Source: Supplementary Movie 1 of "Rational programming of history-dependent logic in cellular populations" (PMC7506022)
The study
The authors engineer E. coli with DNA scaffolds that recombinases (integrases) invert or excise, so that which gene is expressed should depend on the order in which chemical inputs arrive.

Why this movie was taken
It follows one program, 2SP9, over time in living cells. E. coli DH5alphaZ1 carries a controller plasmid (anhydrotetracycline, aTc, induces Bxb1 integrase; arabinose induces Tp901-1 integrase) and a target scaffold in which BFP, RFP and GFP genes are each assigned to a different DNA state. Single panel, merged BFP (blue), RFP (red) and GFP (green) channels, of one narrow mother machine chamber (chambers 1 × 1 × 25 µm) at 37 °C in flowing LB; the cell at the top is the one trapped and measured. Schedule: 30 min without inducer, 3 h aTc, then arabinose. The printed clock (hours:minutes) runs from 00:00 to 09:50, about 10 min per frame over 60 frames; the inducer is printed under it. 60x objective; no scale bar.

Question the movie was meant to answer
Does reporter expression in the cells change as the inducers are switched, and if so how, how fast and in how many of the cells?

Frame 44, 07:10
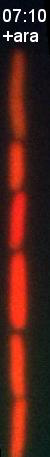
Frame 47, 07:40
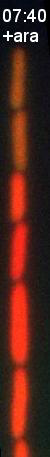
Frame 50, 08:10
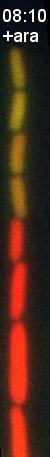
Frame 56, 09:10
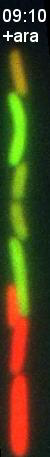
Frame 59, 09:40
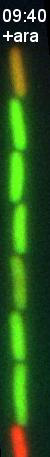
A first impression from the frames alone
GFP diverges between the sisters before their growth does. At 08:10 to 08:20 the two sisters are still of similar length, but the outer one is already clearly more GFP-rich. Only afterwards does the trapped cell nearly stop elongating while its sister approaches a doubling. The other sister pair elongates about equally between 08:20 and 08:40 while its GFP still diverges. Together this suggests that, here, reporter divergence neither follows from growth divergence nor is enough to cause it. It therefore favours unequal recombined plasmid copies or independent Tp901-1 action set close to division. The notes left the direction of cause open; this ordering is new but rests on one pair.

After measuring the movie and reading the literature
Sister bacteria can differ in GFP without growth
In one chamber, newly divided sister bacteria with the same switchable DNA circuit drew apart in green protein in 4 of 11 pairs, in two of them while growing equally fast, so unequal growth is not needed for unequal switching.

When arabinose turns this strain from red to green, do sisters differ in green because one grows more slowly? The first reader saw the trapped cell stay orange while its outer sister turned green, and thought colour split first.

Some evidence is against that. The closed end of the chamber is dimmer, and at 08:10 the sister's excess (1.25-fold in GFP, 1.20-fold in RFP) is almost all shading. The trapped cell was also already 7% shorter at 08:00 and elongated about a fifth less by 08:20. Across the movie, growth diverged in four sister pairs, and GFP clearly led in only two. In one pair growth split for about an hour while GFP hardly did.

What survives is narrower. At 08:20 the excess is 1.52-fold in GFP against 1.15-fold in RFP, and the sister made about three times as much GFP in that interval, while the trapped cell grew like its cousin a. The order holds by about one 10-minute frame.

The firmer result is that unequal growth is not needed. Of 11 sister pairs measured, four clearly diverged in GFP, four did not, and three could not be judged. In two of the four, growth was equal. Cousins a and b stayed within about 3% in length while their GFP ratio rose from 0.96 to 1.37. The daughters of a reached 204 against 147 with equal RFP. Low GFP does not mean arrest either: in an earlier pair the greener sister, 16 against 7 at 05:40, was the one that stopped. Once stopped, that cell and the trapped cell kept GFP about flat while RFP rose, so arrest may help keep the trapped cell orange.

The cause is untested. The scaffold is on a pSC101 plasmid, counted elsewhere at about four copies per cell with uneven partition. Unequal recombined copies, unmasked at septum closure, would fit; so would unequal total copies, integrase or transcription noise. That four pairs did not diverge weakens the simplest partition story.

The source text reports the colour sequence and channel averages, not sisters or growth. The Fig. S6 picture could not be opened. The nearest opened paper is the single-cell plasmid count; what is left as new is a sister split during an integrase switch with growth measured alongside, in one chamber and one lineage. It is a small case of a known kind.

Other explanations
1. Growth arrest or a common fault in T lowers its GFP (about 40% as the main reason for the later T/S gap; cannot explain a/b or a's daughters). For: T elongates least from 08:00; after arrest T and m2 hold GFP about flat (100-108; 32-34) while RFP rises (113 to about 150; 154 to 200). Against: in 08:10-08:20 T grows like a (0.055 vs 0.058) while its GFP production is already about 3-fold below S; RFP still accumulates.

2. Unequal total plasmid number rather than recombined fraction (about 30%): RFP is a stable inherited pool, so equal RFP is a weak test. Not separable.

3. Unequal integrase induction or transcription noise (about 30%). Not separable. Rivals 2 and 3 overlap with the best reading and the figures are not exclusive.

4. Shading or overlay: explains the raw 08:00-08:10 difference; does not explain 08:20 on, or pairs away from the closed end.

5. Dilution: not supported. The slow T has lower GFP; a and b grow equally.

6. Low GFP causes arrest: not supported. a and a2 are GFP-poor and grow; m2 was GFP-rich and arrested.

7. Growth divergence comes first in general: P2 is a case where growth split without a GFP split for about an hour, so growth and GFP can each change alone.

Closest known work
Nearest: PMC7935883 (opened) counts plasmid, mRNA and protein in single E. coli; pSC101 mean 4 copies, modified binomial partitioning, post-division time-lapse. Same: plasmid partition as a source of expression differences. Left as new: sister GFP split during an integrase switch, with growth measured in the same pairs (4 of 11 pairs here).

PMC10960800 (opened): ColE1 copy-number noise gives GFP heterogeneity in microfluidic lineages; antibiotic survival, no switching.
PMC6192656 (opened): models expression-growth cross-correlations and cites Kiviet et al.; steady-state lac expression.
PMC3902917 (opened): random ColE1 plasmid partition at division.
PMC9526072 (opened): theory of mixed replicon copies and their segregation.
PMC10948884 and PMC6349923 (not opened, seen): recombinase memory and logic.
Searches 18-25, 33 and 34 returned no paper on sister divergence during integrase switching; ten searches do not prove absence.

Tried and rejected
Raw GFP at 08:10 as evidence: rejected, matched by RFP shading. T as length-equal at 08:20: rejected (11% shorter). 'GFP leads growth' as a rule: rejected, 2 of 4 growth-diverging pairs. First b lengths (septum minimum; fixed green mask) jumped or took in the red neighbour; replaced by b's half-height green edge, whose 09:20 value fails as b divides. P5 is too close to saturation, P0 too close to the GFP floor, P6 too short and clipped to be judged. Overlay hiding T's pole: the tapered pole is visible just below the label, so unlikely but not excluded. Repeated frames: none among frames 44-60. Total-intensity values assume a linear display, which cannot be checked.

